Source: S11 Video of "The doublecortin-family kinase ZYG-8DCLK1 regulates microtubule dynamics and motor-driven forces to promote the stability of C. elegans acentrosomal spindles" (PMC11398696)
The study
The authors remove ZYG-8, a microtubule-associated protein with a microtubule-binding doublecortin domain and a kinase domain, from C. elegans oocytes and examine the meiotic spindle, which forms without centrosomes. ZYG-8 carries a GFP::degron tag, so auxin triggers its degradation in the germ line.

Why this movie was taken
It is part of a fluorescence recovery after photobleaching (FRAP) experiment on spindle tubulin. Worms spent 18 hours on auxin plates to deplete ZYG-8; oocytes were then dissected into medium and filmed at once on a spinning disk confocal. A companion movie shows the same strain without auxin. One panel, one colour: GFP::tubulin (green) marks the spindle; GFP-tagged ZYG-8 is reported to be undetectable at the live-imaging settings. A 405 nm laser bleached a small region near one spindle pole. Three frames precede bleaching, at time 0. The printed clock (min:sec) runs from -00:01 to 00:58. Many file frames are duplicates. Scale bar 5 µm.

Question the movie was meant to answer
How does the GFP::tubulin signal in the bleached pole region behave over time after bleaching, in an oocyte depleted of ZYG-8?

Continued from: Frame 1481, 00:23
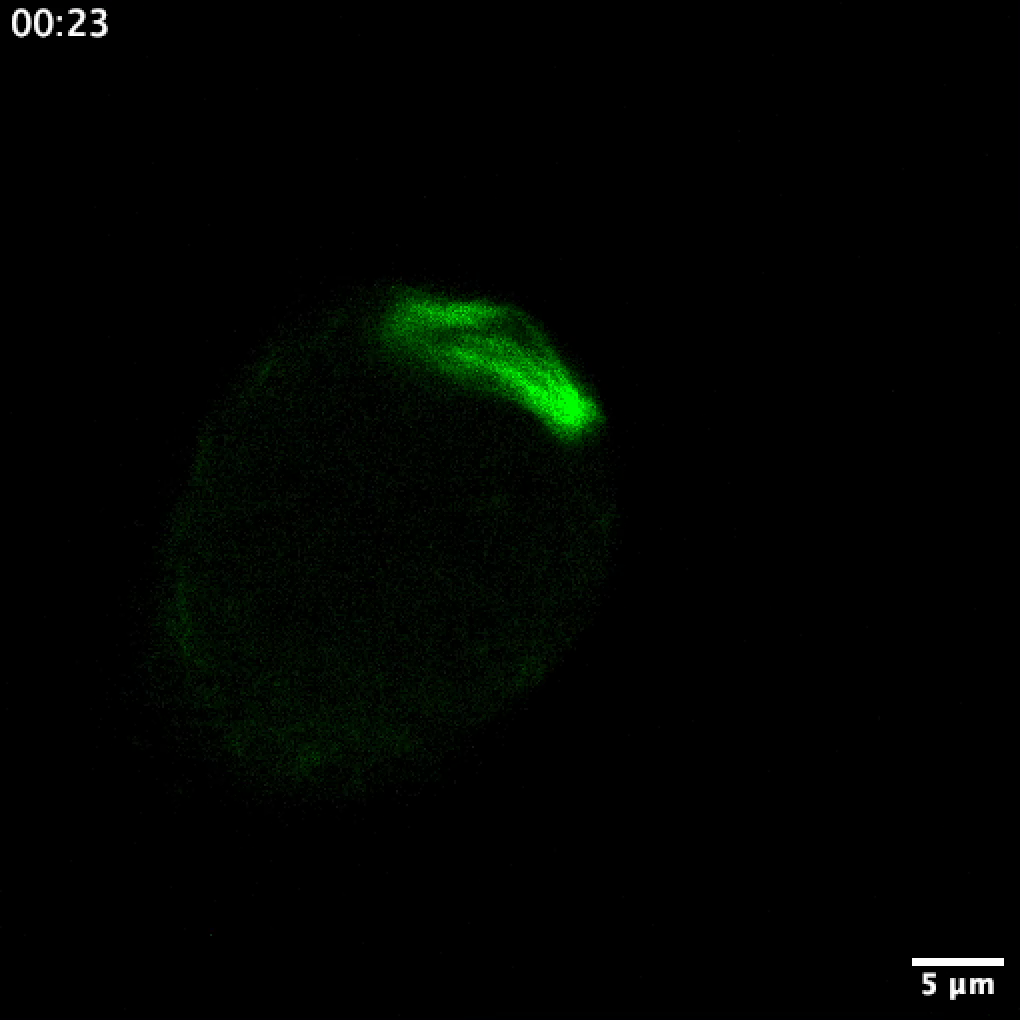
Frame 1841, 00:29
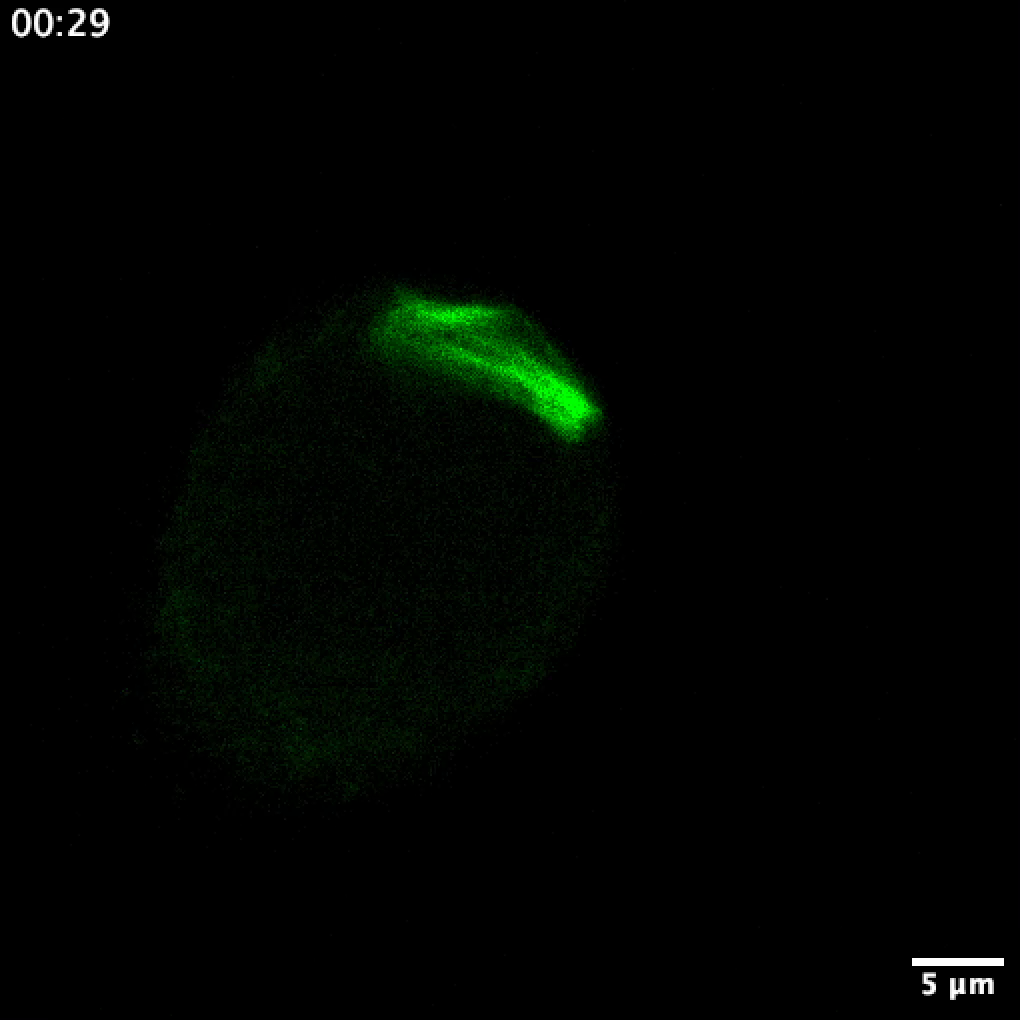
The spindle keeps recovering tubulin as steadily as before while it rearranges its bundles. The bleached half's signal has risen to about 0.8 of its partner's, and the gain is now reaching the pole as well as the cortical bundle. That bundle has become narrower and brighter and sags slightly inward at its middle, while the bundles leading to the unbleached pole have straightened. This reverses the extra bowing at 00:23, so I would now read it as reversible flexing or tilt rather than steady buckling by growing microtubules.

The bleached pole has spread: one corner points along the cortex and its dim inner side reaches roughly 0.5 µm farther out, while the bright pole stays nearly in place. Weakly held microtubule ends could be splaying or sliding outward, perhaps because ZYG-8 is missing, but focus could contribute, and this movie alone cannot assign the cause.

The advance of the cortical bundle's bright stretch has slowed, and the streak nearest the cytoplasm has not clearly moved. With the sharp edge of the mark largely gone, movement and exchange can no longer be told apart well. After about 29 seconds the pole's outermost part is still clearly dimmer than its partner.

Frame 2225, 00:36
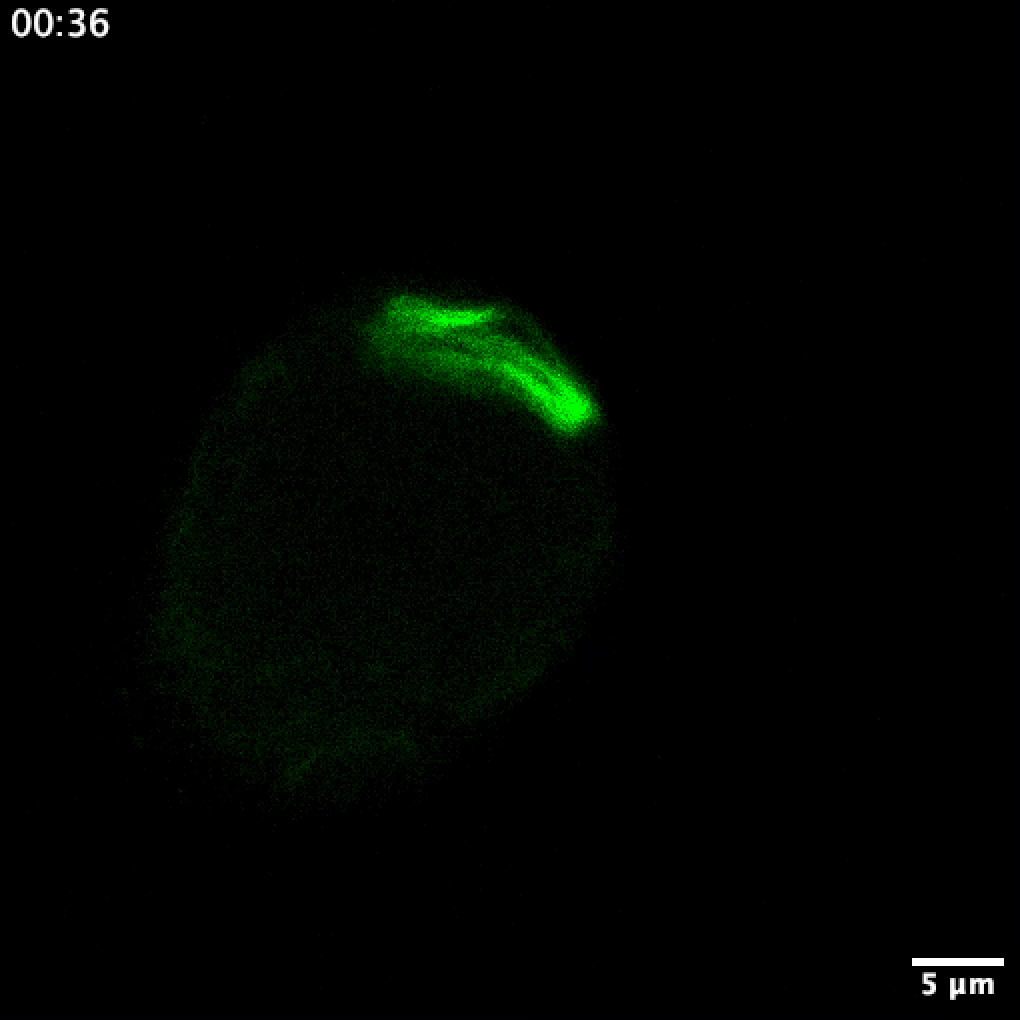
The spindle is refilling its bleached half more evenly while its bundles keep flexing. GFP::tubulin has risen at the bleached pole's cortical side and through the pole region, and the dim area between the cortical bundle and the cytoplasm has become more uniform, so the half now holds nearly 0.9 of its partner's signal. The streak nearest the cytoplasm has lost its sharp poleward end, and its distinct bright part now stops about 2–3 µm nearer the unbleached pole. A retreat that large while the surrounding signal rises is more likely a bundle separating or tilting out of focus than tubulin leaving, so it does not discriminate between exchange and sliding.

The bundles toward the unbleached pole have bowed again and parted across a darker lane, supporting reversible flexing or tilt over one-way buckling. The cortical corner of the bleached pole has become blunt, while the pole's inner side stays broadly splayed and has spread outward by a further few tenths of a micrometre. The opposite pole has hardly moved. After about 36 seconds the outermost part of the bleached pole is still clearly dimmer than its partner, so recovery without ZYG-8 remains incomplete there.

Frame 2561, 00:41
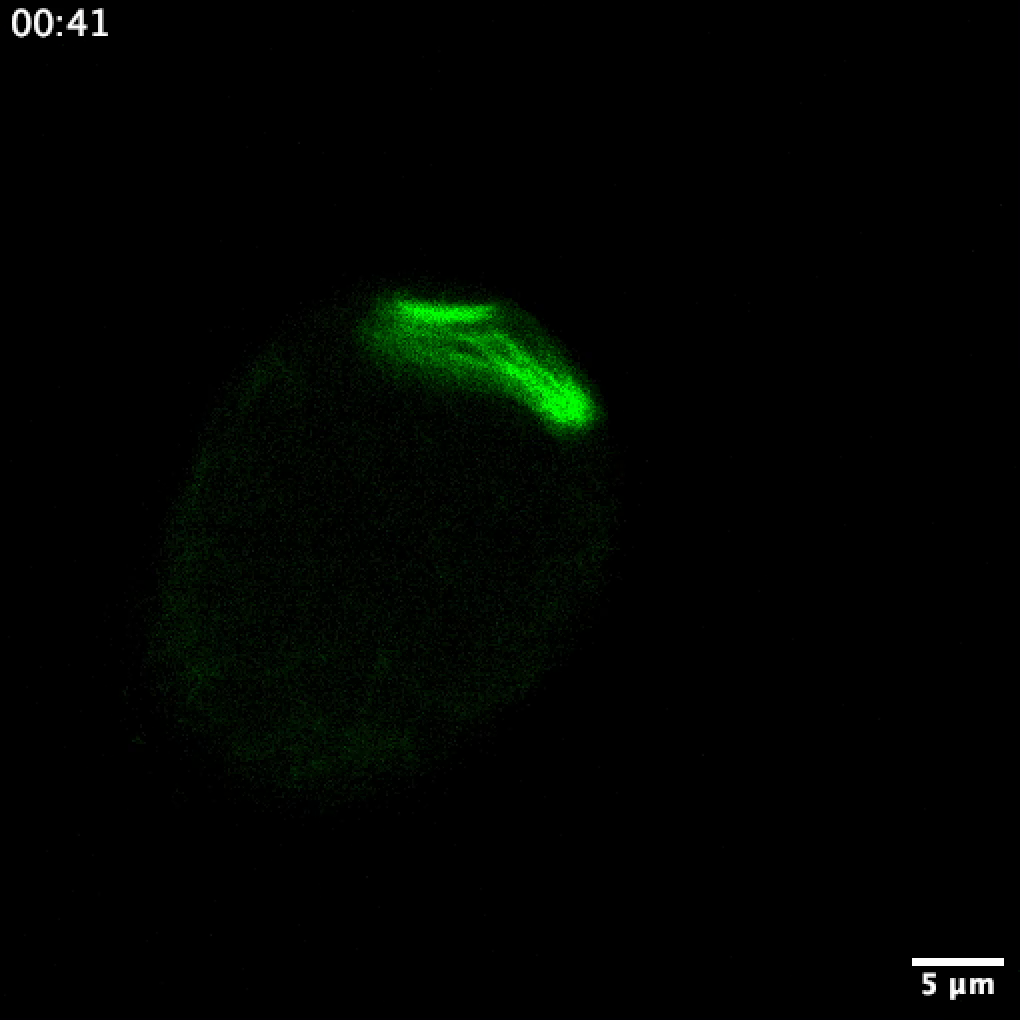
The spindle is drawing its cortical bundle in the bleached half into one straight, compact cable, and GFP::tubulin is now bright along nearly all of it. Its bright stretch reaches a little over 1 µm nearer the bleached pole, mostly in the last two to three seconds, while its inner end stays nearly put. So quick a lengthening probably owes much to partly recovered microtubules packing together or tilting into focus. Total signal in the bleached half has nevertheless kept rising at its earlier pace and is now close to 0.95 of its partner's, so real tubulin return continues alongside the packing. The pole beyond the cable stays broad, and its outermost part is still only about 0.6 times as bright as the opposite tip after about 41 seconds.

The inner bundles have separated again around a darker lane, and the streak nearest the cytoplasm has reappeared 2–3 µm poleward of where it seemed to stop at 00:36, which confirms that its loss was a focus or bundling change. The poles keep their spacing over this interval, so the slow outward creep of the bleached pole has levelled off.

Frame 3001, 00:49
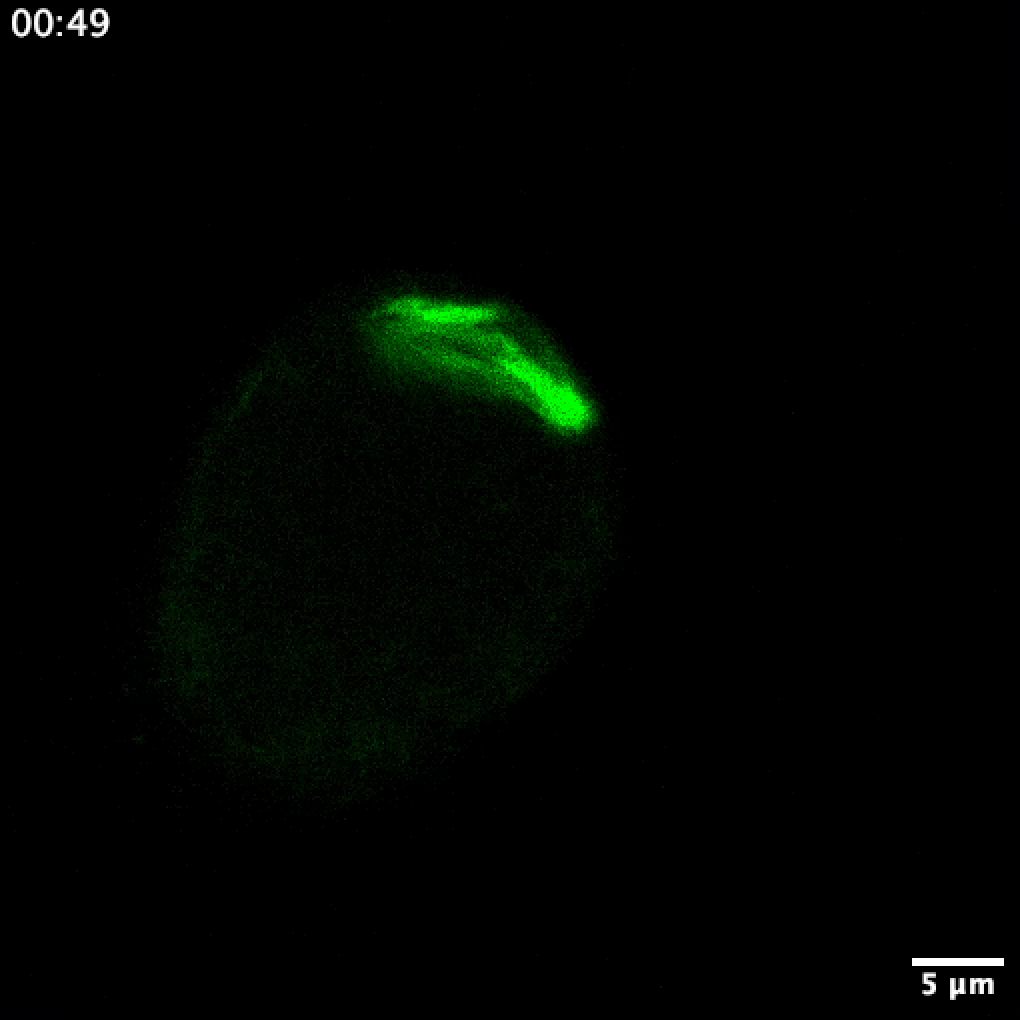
The spindle is loosening the cable it had drawn together along the cortex while packing the bundles of its unbleached half more tightly. The bleached-half cable no longer runs straight: its poleward third has dimmed and sits a few tenths of a micrometre closer to the cortex, leaving the brightest stretch about 0.5–1 µm shorter at that end, with its inner end nearly unmoved. Turnover would not easily lengthen and then shorten the cable within seconds, so the sudden reach toward the pole at 00:41 was probably mostly microtubules aligning or tilting into focus. The bleached half as a whole has not lost what it had gained: its signal stays near 0.95 of its partner's, so the return of tubulin was real and has now nearly levelled off.

The streak nearest the cytoplasm now continues farther into the bleached half across a dark lane from its neighbour. This could be local sliding, but the bundle has also separated, so it is weak evidence.

The poles keep roughly their spacing. After about 49 seconds the bleached pole remains broad and its outer part much dimmer than its partner, while the rest of the half has largely recovered.

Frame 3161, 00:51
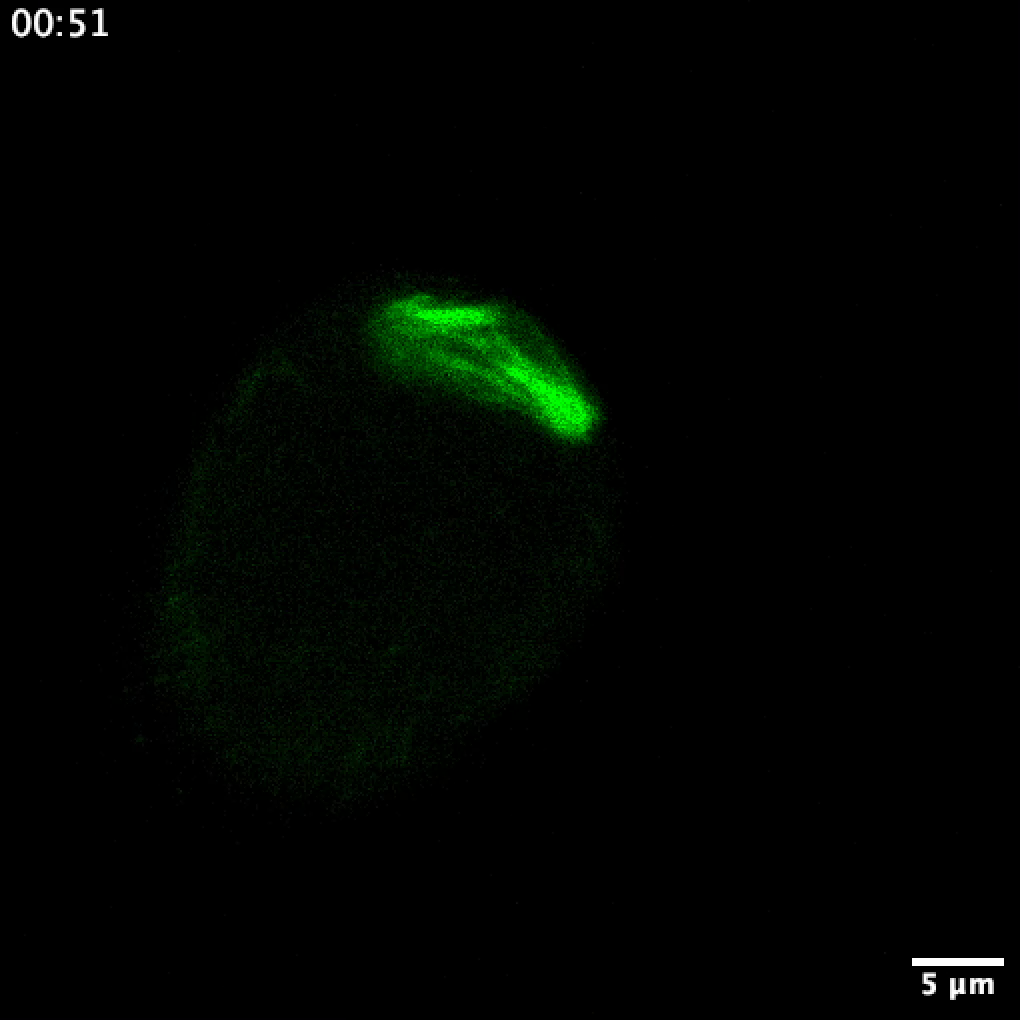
The spindle is reopening the bundles of its unbleached half within about two seconds, undoing the tighter packing seen at 00:49. Dark lanes widen between the bundles leading to the bright pole. The streak nearest the cytoplasm becomes a distinct strand that can be followed from the bleached half toward that pole. Its poleward end has not clearly advanced, so it probably stands out because bundles separated or tilted into focus, rather than because new tubulin arrived. Such repeated parting and closing suggests loosely coupled bundles, perhaps shifting around unlabelled chromosomes, but this movie alone cannot tie that to loss of ZYG-8.

The cortical cable keeps its length within a few tenths of a micrometre, with its inner end in place. Both poles shift slightly toward the unbleached side, which fits small drift or tilt better than elongation. The bleached pole remains broad and much dimmer than its partner after about 51 seconds, with no measurable further refilling.

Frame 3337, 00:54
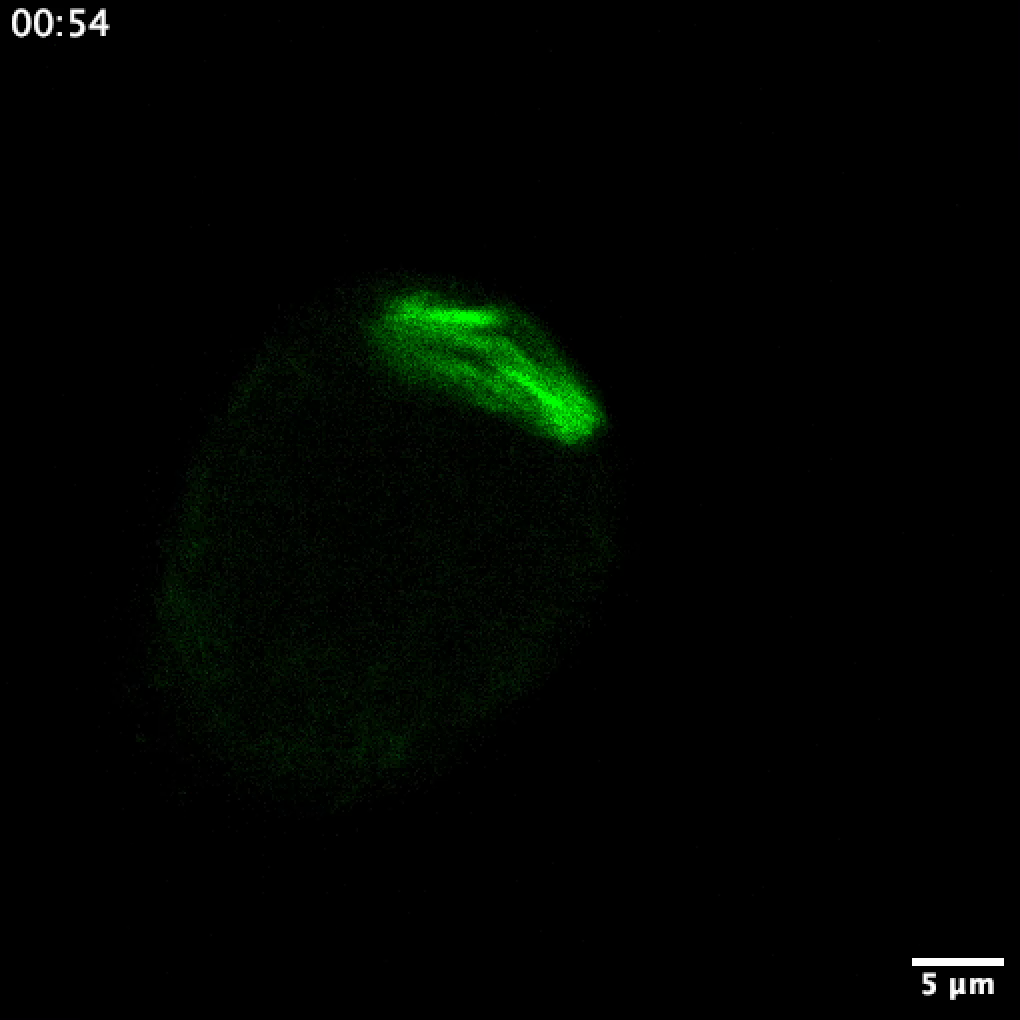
The spindle goes on separating its bundles without gaining noticeable tubulin. In the unbleached half, the thick bundle leading to the bright pole resolves into a narrow inner strand and a fainter outer one that arches toward the cortex. The dark lane between this group and the strand nearest the cytoplasm also stays open. Since the lanes have kept widening since 00:51, this opening has lasted longer than a brief flicker, and it probably reflects weakly coupled bundles parting, or the spindle slowly rolling through the focal plane.

The cortical cable in the bleached half has thinned, and its brightest stretch has lost about half a micrometre at the poleward end while its inner end stays put. Unbleached microtubules sliding poleward should not shorten it this way, so refocusing or loosening fits better. Both ends of the spindle move by up to about 0.2 µm in the same direction, again favouring drift over elongation in this interval. After about 54 seconds the outer part of the bleached pole is still broad and dimmer than its partner, although the half as a whole holds about 0.9 of its partner's signal.

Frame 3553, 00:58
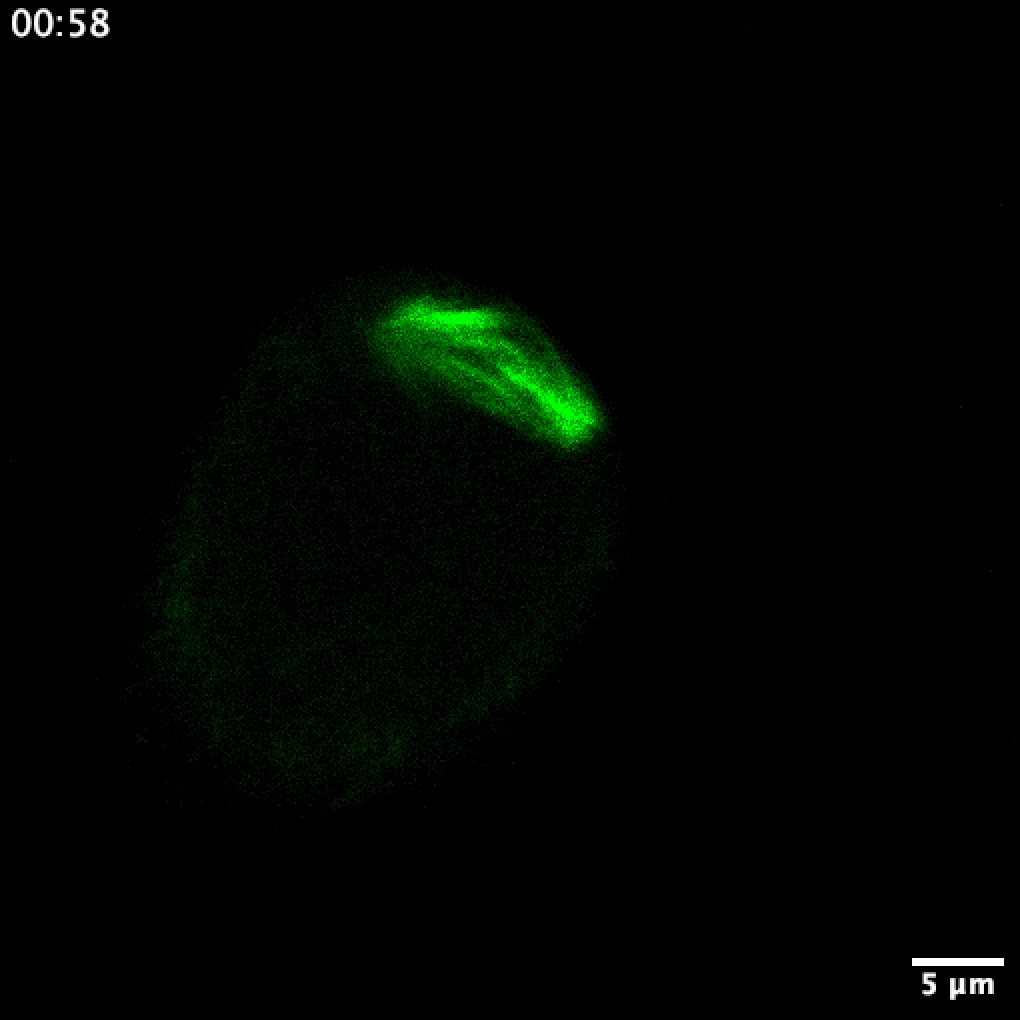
The spindle ends the recording with its bleached half largely but unevenly refilled, while its bundles keep shifting. The cortical cable thickens and joins more continuously with the bleached pole's cortical corner, its brightest stretch reaching only a few tenths of a micrometre farther poleward. The strand nearest the cytoplasm narrows into a thin line beside a persistent dark lane. Both changes are gradual and small, so bundling or tilt probably explains them better than new tubulin.

After about 58 seconds the cable is nearly as bright as the unbleached bundles, and the bleached half has regained roughly 85% of what it lost relative to its partner. The outer part of the pole lags: it stays broad and about 0.6 times as bright as the opposite tip, although it was the brighter one before bleaching. The pole spacing has changed little since about 00:40, but it is more than 1 µm longer than at the start, mostly because the bleached pole moved outward, so slow one-sided elongation is likely. Without ZYG-8 tubulin is still replaced, probably by microtubules moving poleward together with exchange. Whether ZYG-8 loss slows this turnover needs measured curves from many spindles, corrected for imaging bleaching, compared with the no-auxin oocytes.

